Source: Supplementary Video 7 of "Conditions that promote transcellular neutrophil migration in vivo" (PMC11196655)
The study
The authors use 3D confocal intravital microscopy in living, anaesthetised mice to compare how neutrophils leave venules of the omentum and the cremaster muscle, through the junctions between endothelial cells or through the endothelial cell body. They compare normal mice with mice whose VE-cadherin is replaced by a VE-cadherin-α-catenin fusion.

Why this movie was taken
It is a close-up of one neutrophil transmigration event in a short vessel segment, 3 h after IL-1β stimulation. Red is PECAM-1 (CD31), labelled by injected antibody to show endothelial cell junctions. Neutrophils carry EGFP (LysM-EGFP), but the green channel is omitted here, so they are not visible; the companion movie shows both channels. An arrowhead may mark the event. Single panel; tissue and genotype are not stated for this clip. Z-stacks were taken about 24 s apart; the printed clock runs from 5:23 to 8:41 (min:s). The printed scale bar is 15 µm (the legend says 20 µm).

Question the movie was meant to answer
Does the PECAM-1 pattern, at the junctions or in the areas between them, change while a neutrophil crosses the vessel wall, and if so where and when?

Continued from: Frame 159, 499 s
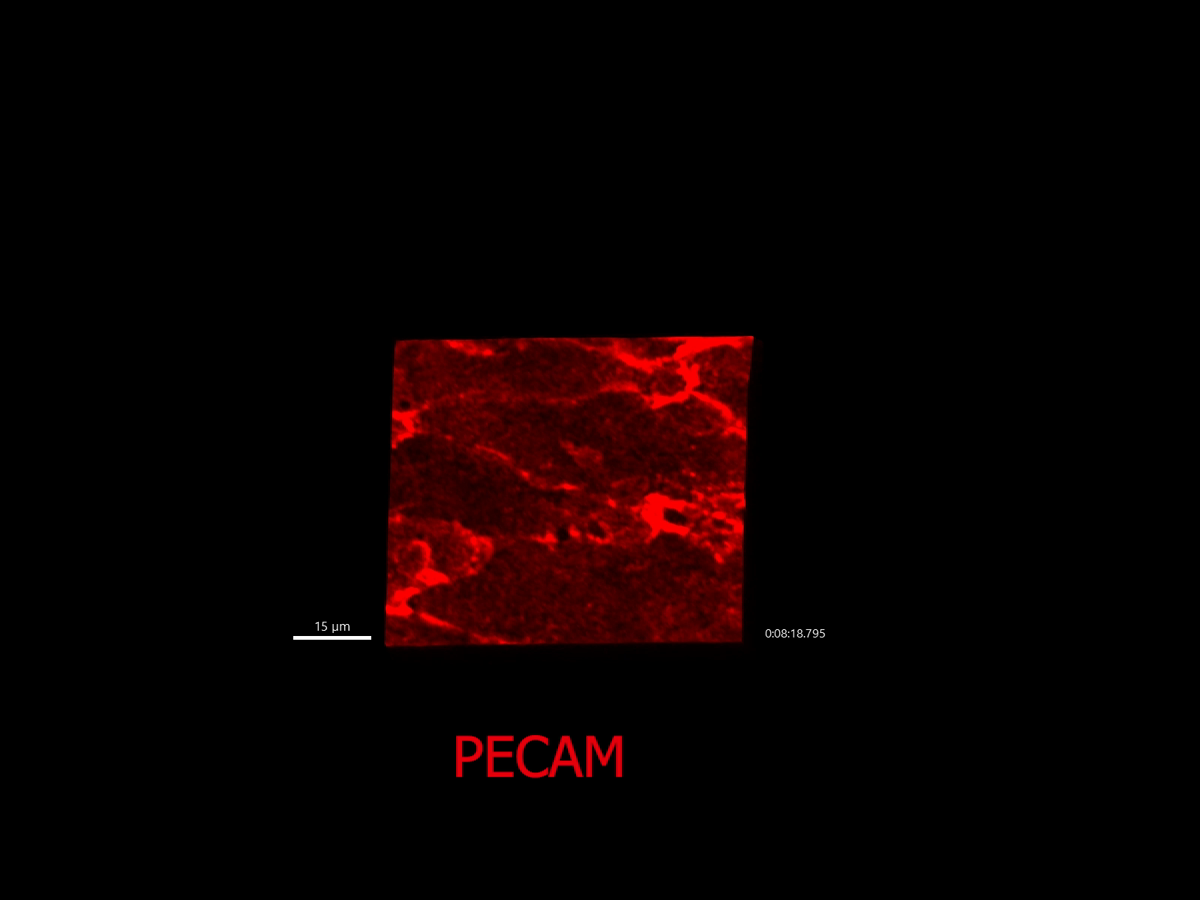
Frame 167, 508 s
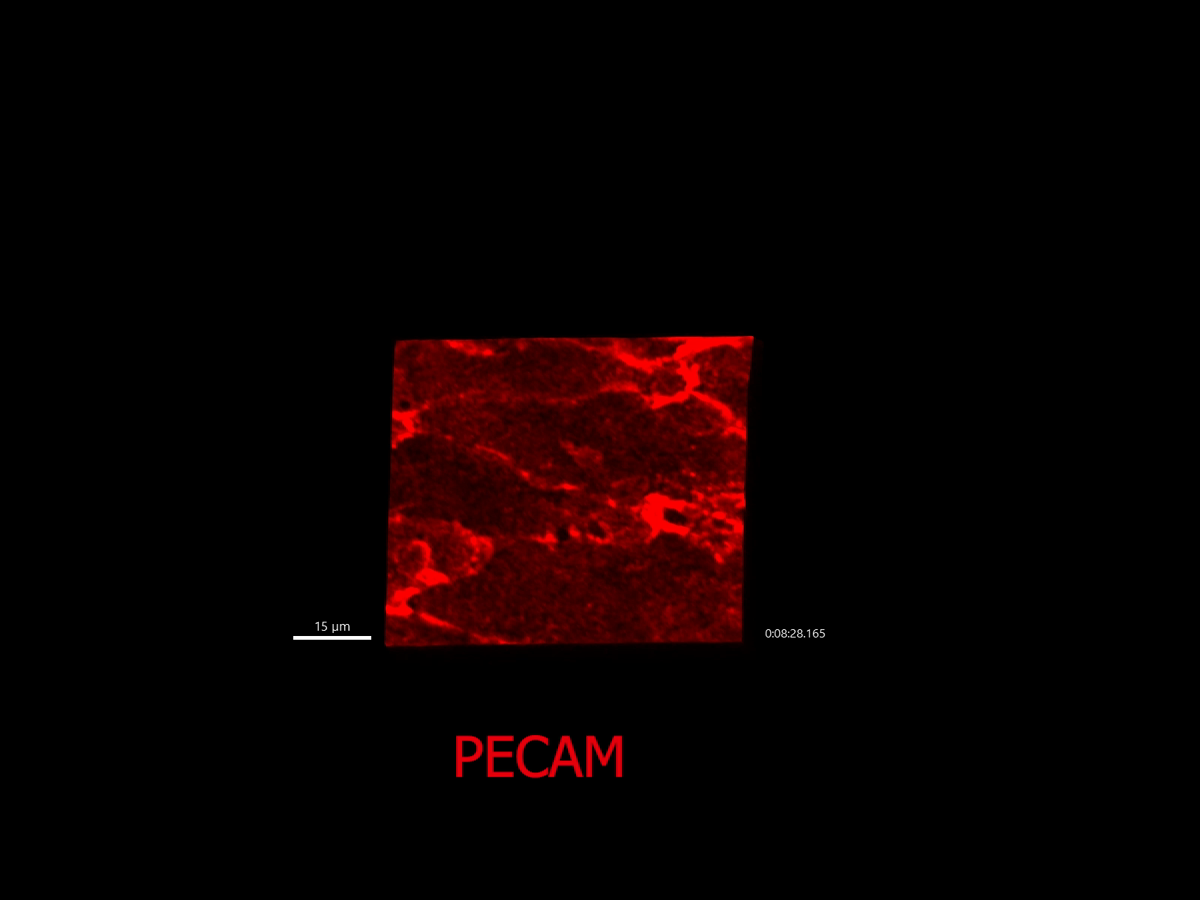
The endothelium gives no new sample over these 9 s. The sealed site in the cell body, the small patch beside it, the opening in the patchy border and the open-sided junctional ring all match the 499 s view down to the grain, so this is that stack still on display.

The evidence for resealing therefore stays at two separate stacks, and the collapse of the oval into a patch at one. The PECAM-1 pattern alone shows a gap opening and closing within a cell body, which a cell that probed and withdrew could also cause. The companion view argues against withdrawal: EGFP filled the gap, then shrank to a knob there while a body filled the loop beside it, and left the gap as it closed. What remains unproven is that this neutrophil went on through the basement membrane and into the tissue, because the companion view does not resolve depth.

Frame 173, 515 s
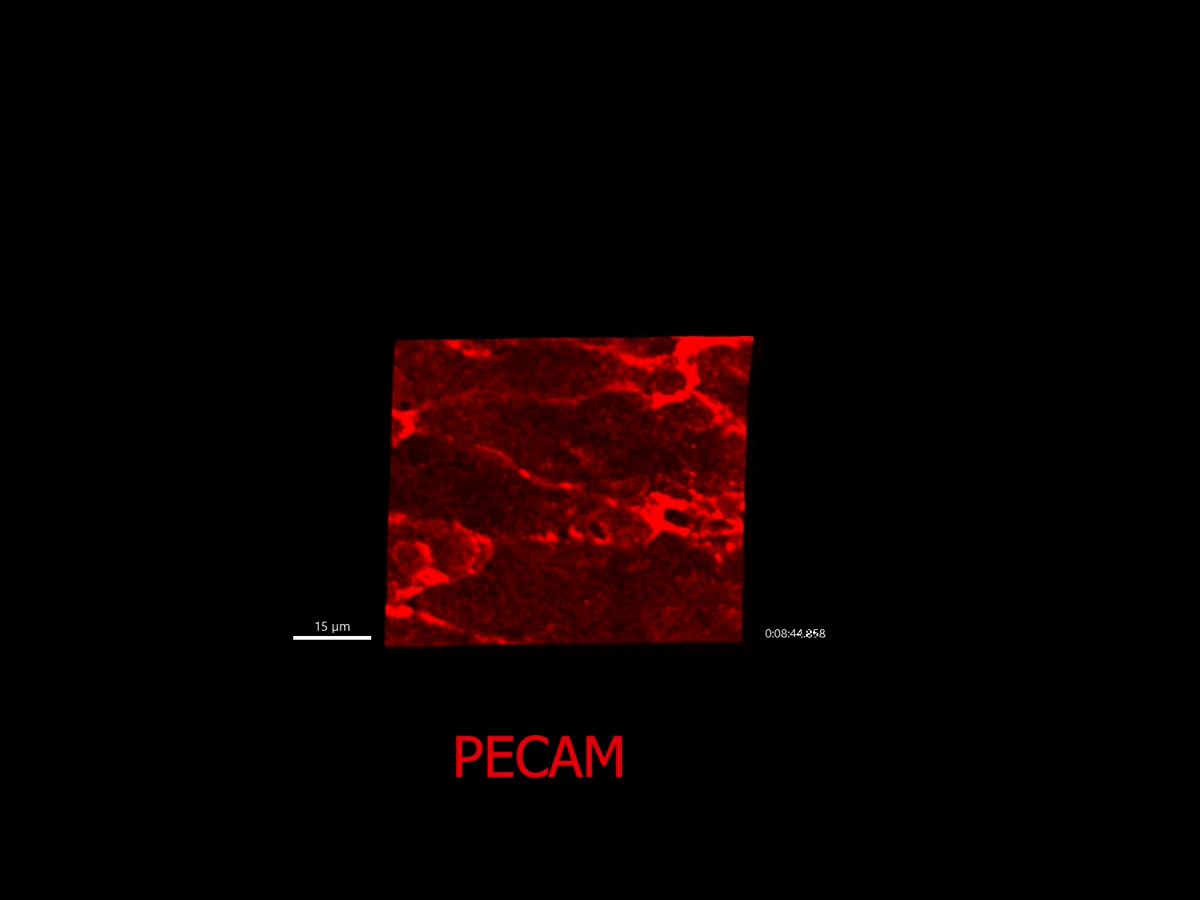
The endothelium still looks sealed where the pore was, and the PECAM-1 disturbance beside it is dispersing. This is a fresh stack, about 25 s after the last, because its content is new and the overprinted clock appears to read about 8:44, so it belongs to about 524 s. No dark centre has returned in the cell body, now for a third stack, and the filled patch has faded to a short, faint strand. That fits membrane relaxing as a neutrophil moves off, though depth could contribute.

The flanking border on the patchy-border side is brighter still and now continuous, with no opening, so junctional PECAM-1 next to the closed pore is increasing while the opposite flanking border stays the same.

The small opening in the patchy border is narrower, about 1.6 µm, and less dark, perhaps beginning to close. The ringed spot beside it stays open and has become a sharper slanted oval. The thick ring's near wall has thinned around a slightly larger centre, and the neighbouring loop outlines a longer gap, suggesting junctional remodelling there continues independently of the closed site.

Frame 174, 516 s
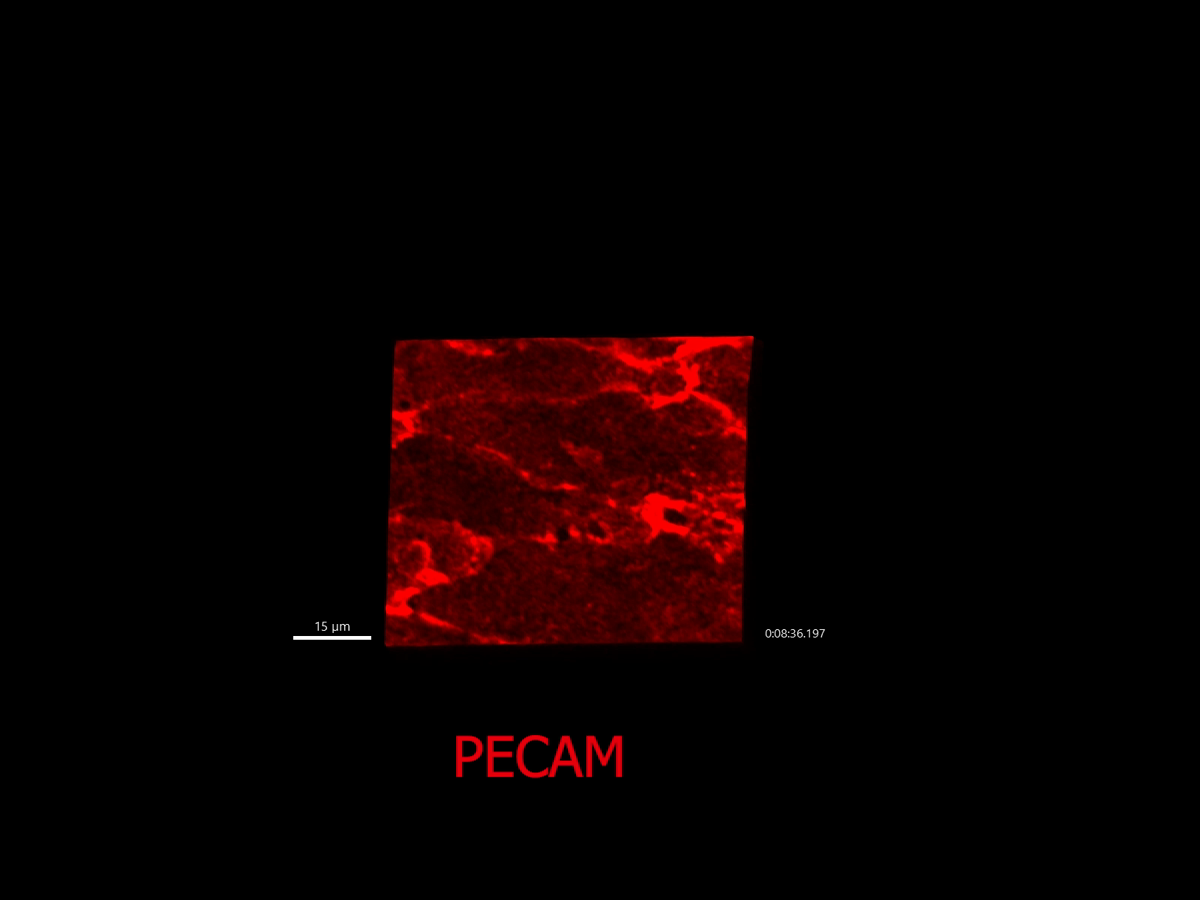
The endothelium has not reversed course here. The printed clock reads 8:36, before the roughly 8:44 overprinted on the previous view, so this view comes earlier in the biology. It also matches the stack from 499 s, with the filled PECAM-1 patch and strand beside the sealed pore, the darker opening of about 2.2 µm in the patchy border, and the thick-walled, open-sided ring. The patch has therefore not regrown, and that opening has not widened again.

Read in clock order, the cell body stays sealed while the patch shrinks to a short strand, still consistent with endothelial membrane relaxing as a neutrophil leaves. The flanking border brightens, the patchy-border opening narrows and the ring's near wall thins over the same step. Those changes rest on that one last stack, and this view adds no independent sample.

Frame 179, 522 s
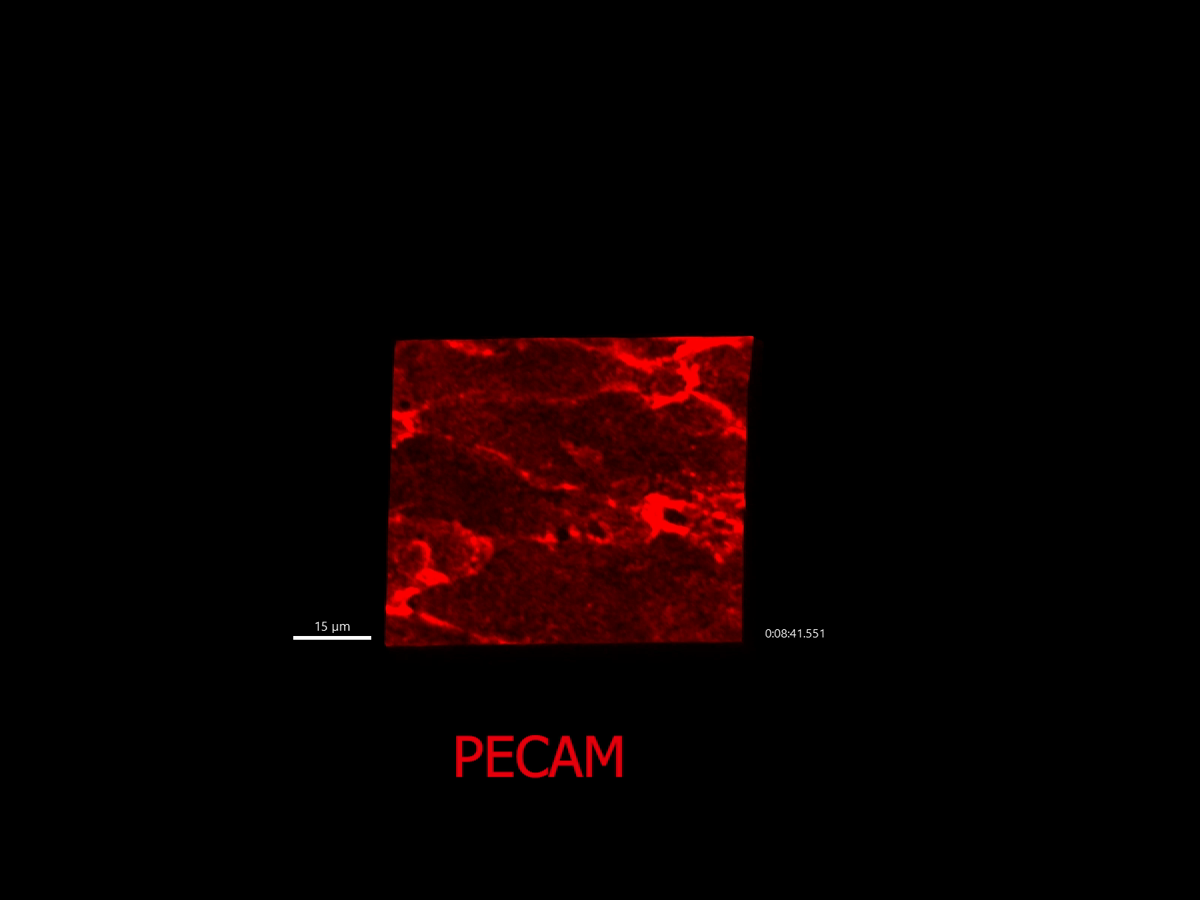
The endothelium gives no new sample over these 5 s. The sealed cell body, the PECAM-1 patch and strand beside it, the opening in the patchy border and the open-sided junctional ring all keep the same shape and grain up to 8:41, so this is still the 499 s stack.

In clock order, a faint 1 µm spot in the cell body at 349 s becomes a clear gap by 375 s, widens to nearly 4 µm by 399 s, holds at 424 s, narrows by 449 s and is filled from 474 s onward. The flanking borders show no matching opening, and the one on the patchy-border side is brighter by 499 s, after closure. With the EGFP of the companion view in the gap and then in the loop beside it, the area between junctions changes because a neutrophil passes through the cell body and the membrane reseals behind it. The separate changes at the patchy border and ring are not tied to this cell. The ring's centre has almost no EGFP in several stacks, so it looks more like junctional remodelling, while the patchy-border openings are partly hidden in the companion view.

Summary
Endothelial cells line this inflamed venule, joined at PECAM-1-labelled junctions. Neutrophils can leave between the cells or through one cell body. The wall was freshly sampled only about every 25 s, with repeated views in between.

No clear gap was present in the key cell at 323–349 s, though a faint 1 µm spot lay at the site at 349 s. A PECAM-1-free gap of about 2 µm was clear by 375 s, widened to nearly 4 µm by 399 s, held at 424 s, narrowed by 449 s and was filled from 474 s. Its clear lifetime was therefore roughly 75–125 s. A PECAM-1 arc formed beside the gap at 424 s, closed into an oval by 474 s and shrank to a patch by 499 s, with only a short strand left at about 524 s. The companion movie shows neutrophil EGFP filling the gap at 399–424 s, reduced to a knob there at 449 s while a dim body filled the loop, and gone from the gap by 474 s. This is a neutrophil passing through the cell body, with the membrane resealing behind it.

Separately, a patchy border carried a persistent ringed spot and, from 449 s, a second small opening. The thick junctional ring became open-sided by 474 s.

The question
Yes, PECAM-1 changes between junctions: the frames at 375–394 s show the gap starting, 399–441 s show it wide, 449 s narrowing and 474–522 s sealed. PECAM-1 is lost from the gap without a continuous rim, but one flank is brighter at 375–449 s, and a loop forms beside it around the neutrophil.

The nearest flanking borders show no matching opening. One of them instead becomes brighter and more continuous at 499 s and about 524 s, after the gap has closed; this could be junctional strengthening or a small depth change. PECAM-1 also changes at the patchy border and the thick ring, but nothing ties those changes to this event. Depth is not resolved, so exit through the basement membrane is unproven.

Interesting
1. The PECAM-1 loop lies beside the gap, outlines the neutrophil's body and outlasts the gap. It could be endothelial membrane draped over the cell; endothelial domes enclosing neutrophils are known in inflamed cremaster venules (PMC2250804). PECAM-1 on the neutrophil could also contribute. The sequence is fairly secure, its side of the wall uncertain. Side views with a basement membrane label would place the cell.

2. The gap in the cell body has PECAM-1 gathered on only one flank, whereas the spot at the patchy border is ringed more fully. The two kinds of opening may draw on different membrane pools. My confidence is low, because this is one event and rim signal is weak. Intensity profiles over many events, with ICAM-1 and a membrane dye, would test this.

3. An 8 µm PECAM-1 circle appears at 399 s only, with virtually no EGFP inside it although EGFP surrounds it. It may be another PECAM-1-bearing blood cell touching the wall. The missing EGFP is clear, the identity a guess. Labels for lymphocytes, monocytes and platelets would tell.

4. Two openings sit side by side on one weakly labelled border. They could mark an exit hotspot, but the ringed spot holds almost no EGFP at 474 s, so remodelling is equally possible. Tracking neutrophils with VE-cadherin labelling, compared with unstimulated vessels, would tell.

